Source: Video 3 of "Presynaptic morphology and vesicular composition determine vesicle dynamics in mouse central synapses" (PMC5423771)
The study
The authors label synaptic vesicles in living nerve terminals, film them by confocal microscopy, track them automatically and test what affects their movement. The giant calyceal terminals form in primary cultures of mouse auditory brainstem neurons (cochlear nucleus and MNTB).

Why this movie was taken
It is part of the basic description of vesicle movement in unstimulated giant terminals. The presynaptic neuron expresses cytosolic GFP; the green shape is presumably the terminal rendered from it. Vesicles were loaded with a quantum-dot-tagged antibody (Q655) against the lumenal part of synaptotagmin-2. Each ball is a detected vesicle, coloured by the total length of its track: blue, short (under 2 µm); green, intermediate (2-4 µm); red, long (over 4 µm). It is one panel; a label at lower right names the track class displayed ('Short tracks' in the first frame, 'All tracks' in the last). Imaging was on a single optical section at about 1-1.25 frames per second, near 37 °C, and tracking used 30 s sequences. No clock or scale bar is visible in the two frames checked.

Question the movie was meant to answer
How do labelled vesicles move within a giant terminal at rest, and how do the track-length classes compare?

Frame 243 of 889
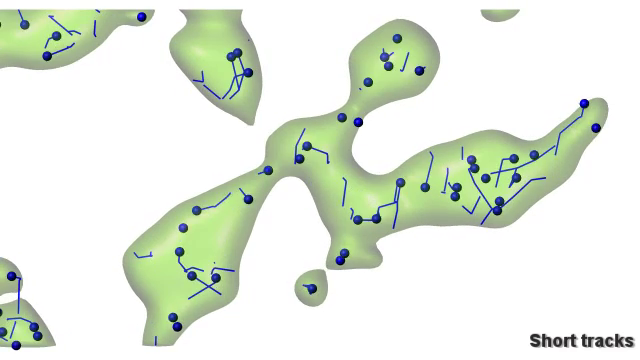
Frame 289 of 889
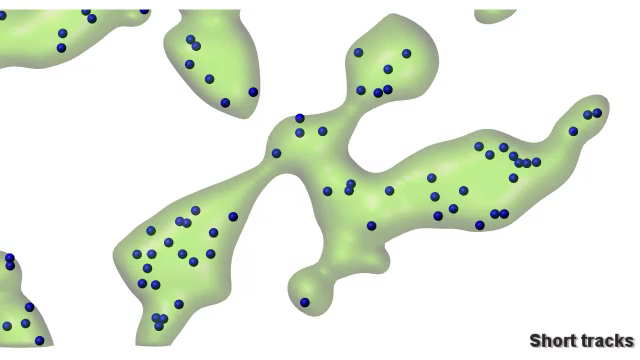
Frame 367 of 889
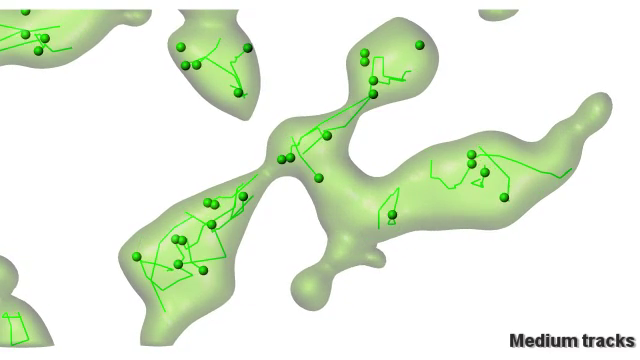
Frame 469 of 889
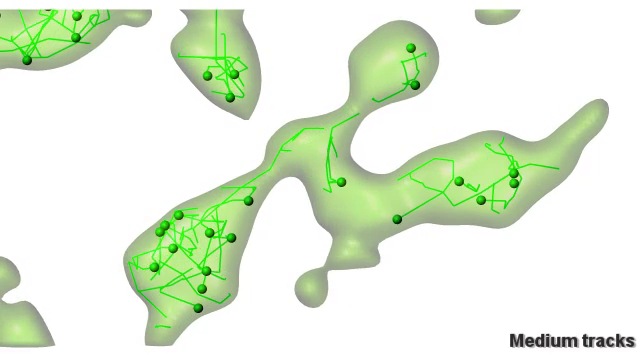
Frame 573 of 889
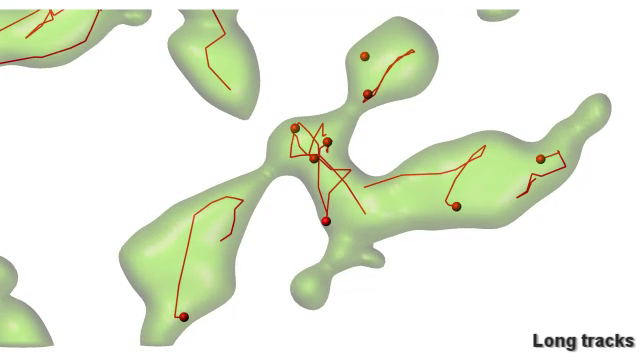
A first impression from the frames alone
Two compartments of one terminal hold opposite mixtures of track classes at the same moment. Near frame 454 the lower swelling and its entrance hold roughly a dozen or more intermediate vesicles and the arm about six. At the matching short-class moment (249) the lower swelling holds about six and the arm a dozen or more. The combined display (855) shows the same contrast. Recording-end truncation acts equally on both compartments at one instant, so it cannot explain the difference. Possible causes: the lower swelling lies flatter in the optical section and keeps vesicles in view longer; its cytoplasm confines vesicles laterally; or crowding in the arm breaks tracks more often. This qualifies the earlier note that compartment alone does not set mobility. Counts are by eye.

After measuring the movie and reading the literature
Uneven track colours, no cause shown
In one filmed nerve terminal, two bulges do show opposite mixes of "short" and "medium" vesicle tracks late in the recording, but they start out identical, the contrast rests on roughly ten extra persistent tracks, and measurements of vesicle number, step size and loss could not establish any difference in how the vesicles behave.

What cannot be tested comes first: there is one recording of one terminal, one pair of compartments picked after looking, and no thickness data or track file. No other movie shows track classes by place (0 of 3).

The contrast itself is there. The movie replays the same 29 steps four times. At step 23 the lower swelling holds 5 short and 14 medium vesicles, the arm 14 and 6. Medium vesicles are more numerous in the swelling at 24 of 29 steps, and the combined replay, other borders and other thresholds agree.

The stills hid the time course. At the first step the compartments match: 19 and 20 short, 3 and 3 medium. The gap opens from step 6-7, peaks at step 22 and has shrunk to 7 against 4 at the end. Nor is the swelling alone: the top-left process has a medium share of 0.40 beside its 0.45, against 0.18-0.27 in the other three.

I rebuilt tracks by two methods. Both compartments hold equal numbers of spots (20.9 and 21.2 per frame) at similar spacing. Overall loss is near equal (ratio 0.97, interval 0.72-1.32), and steps are about 9% longer in the swelling (0.96-1.24). These intervals do not prove equality. Two measurements lean towards a real difference: per-track step gives p=0.053 in one linking, though 0.32 in the other, and the arm loses more tracks in steps 6-14 (36 of 196 against 23 of 172), reversing later.

Is chance enough? The contrast rests on 18-22 medium tracks against 9-10, each recounted for a dozen or more steps. For this pair alone, identical simulated compartments match it in only 2-5% of runs, and Fisher gives 0.011 and 0.030. But it was the striking pair among five: some pair differs as much in 35-46% of simulated sets, the five-way split gives p=0.086 and 0.17, and track shuffling 0.12-0.24. I lean to chance plus whole-track colouring, at about 55%. A modest mobility difference is the main rival. Longer view, crowding and confinement are unsupported rather than excluded.

Dense labelling adds doubt: spots lie 0.2 µm apart but links reach 0.8 µm, although random linking does not reproduce the data.

The paper draws this terminal by class (Fig. 2A), seems to circle these swellings before pooling them, and reports mobility rising with swelling area (Fig. 3F). Only the per-swelling counts and their timing are new.

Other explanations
1. Real modest mobility difference (about 22%): steps about 9% longer in the swelling are in the right direction and borderline in 1 of 2 linkings (p=0.053; 0.32). The paper's rule that larger swellings are more mobile (Fig. 3F) points the other way on visible areas, but the swelling is cut off.
2. Flatter swelling keeps vesicles in view longer (about 8%): overall loss ratio near 1 gives no support, but its interval reaches 0.66-0.72. The paper's 2D/3D control (n=3) finds class ratios unchanged, not per swelling.
3. Crowding breaks tracks in the arm (about 8%): spacing and overall loss nearly equal, but the arm's higher loss in steps 6-14 (18% vs 13%; 14% vs 9%) is what it predicts for that window. The later reversal speaks against a fixed cause.
4. Lateral confinement (about 7%): not tested; no angular or displacement analysis was made.
5. Mislinking: likely contributes everywhere, since spacing of about 0.2 µm is far below the 0.8 µm search limit. Pure random relinking would give 61-76% long tracks and 0.35-0.37 µm steps, unlike the data.
6. Recording-end truncation: the first reader is right that it cannot by itself create a same-instant difference.

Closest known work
Nearest: PMC5423771 (source; passages and nine figures opened): draws the same terminal by class and reports that diffusion rises with swelling area. Left as new: only the per-swelling class counts and their time course in this 1 terminal.
PMC5025287 (passages opened): mossy-fibre terminals, FRAP variable between locations in one terminal, averaged per terminal; crowding limits mobility. Differs: FRAP, no track classes.
PMC3362565 (passages opened): quantum-dot vesicle tracking, synaptic vs extrasynaptic diffusion in hippocampal neurons. Differs: no two compartments of one giant terminal.
PMC6379440 and PMC6939482 (abstracts only): calyx swellings and stalks; microtubules in swellings. Context only.

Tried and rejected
First colour detector missed many balls and was replaced. Long-class counts include some false hits at line crossings. Distance-only linking over-joins short tracks; trail-guided linking breaks medium ones (median 1.89 µm, below the class limit); both are reported. The random-position null does not reproduce the data. My first wording, that vesicles in the two bulges "move alike", was withdrawn after a check: the intervals are too wide and two measurements lean the other way. Sensitivity of the step test: against the knob it detects a difference in both linkings (p=0.007, 0.004), against the junction in only one (p=0.007, 0.38). "Artefact" here means the most likely reading, sampling plus display, at about 55%, not a demonstration.

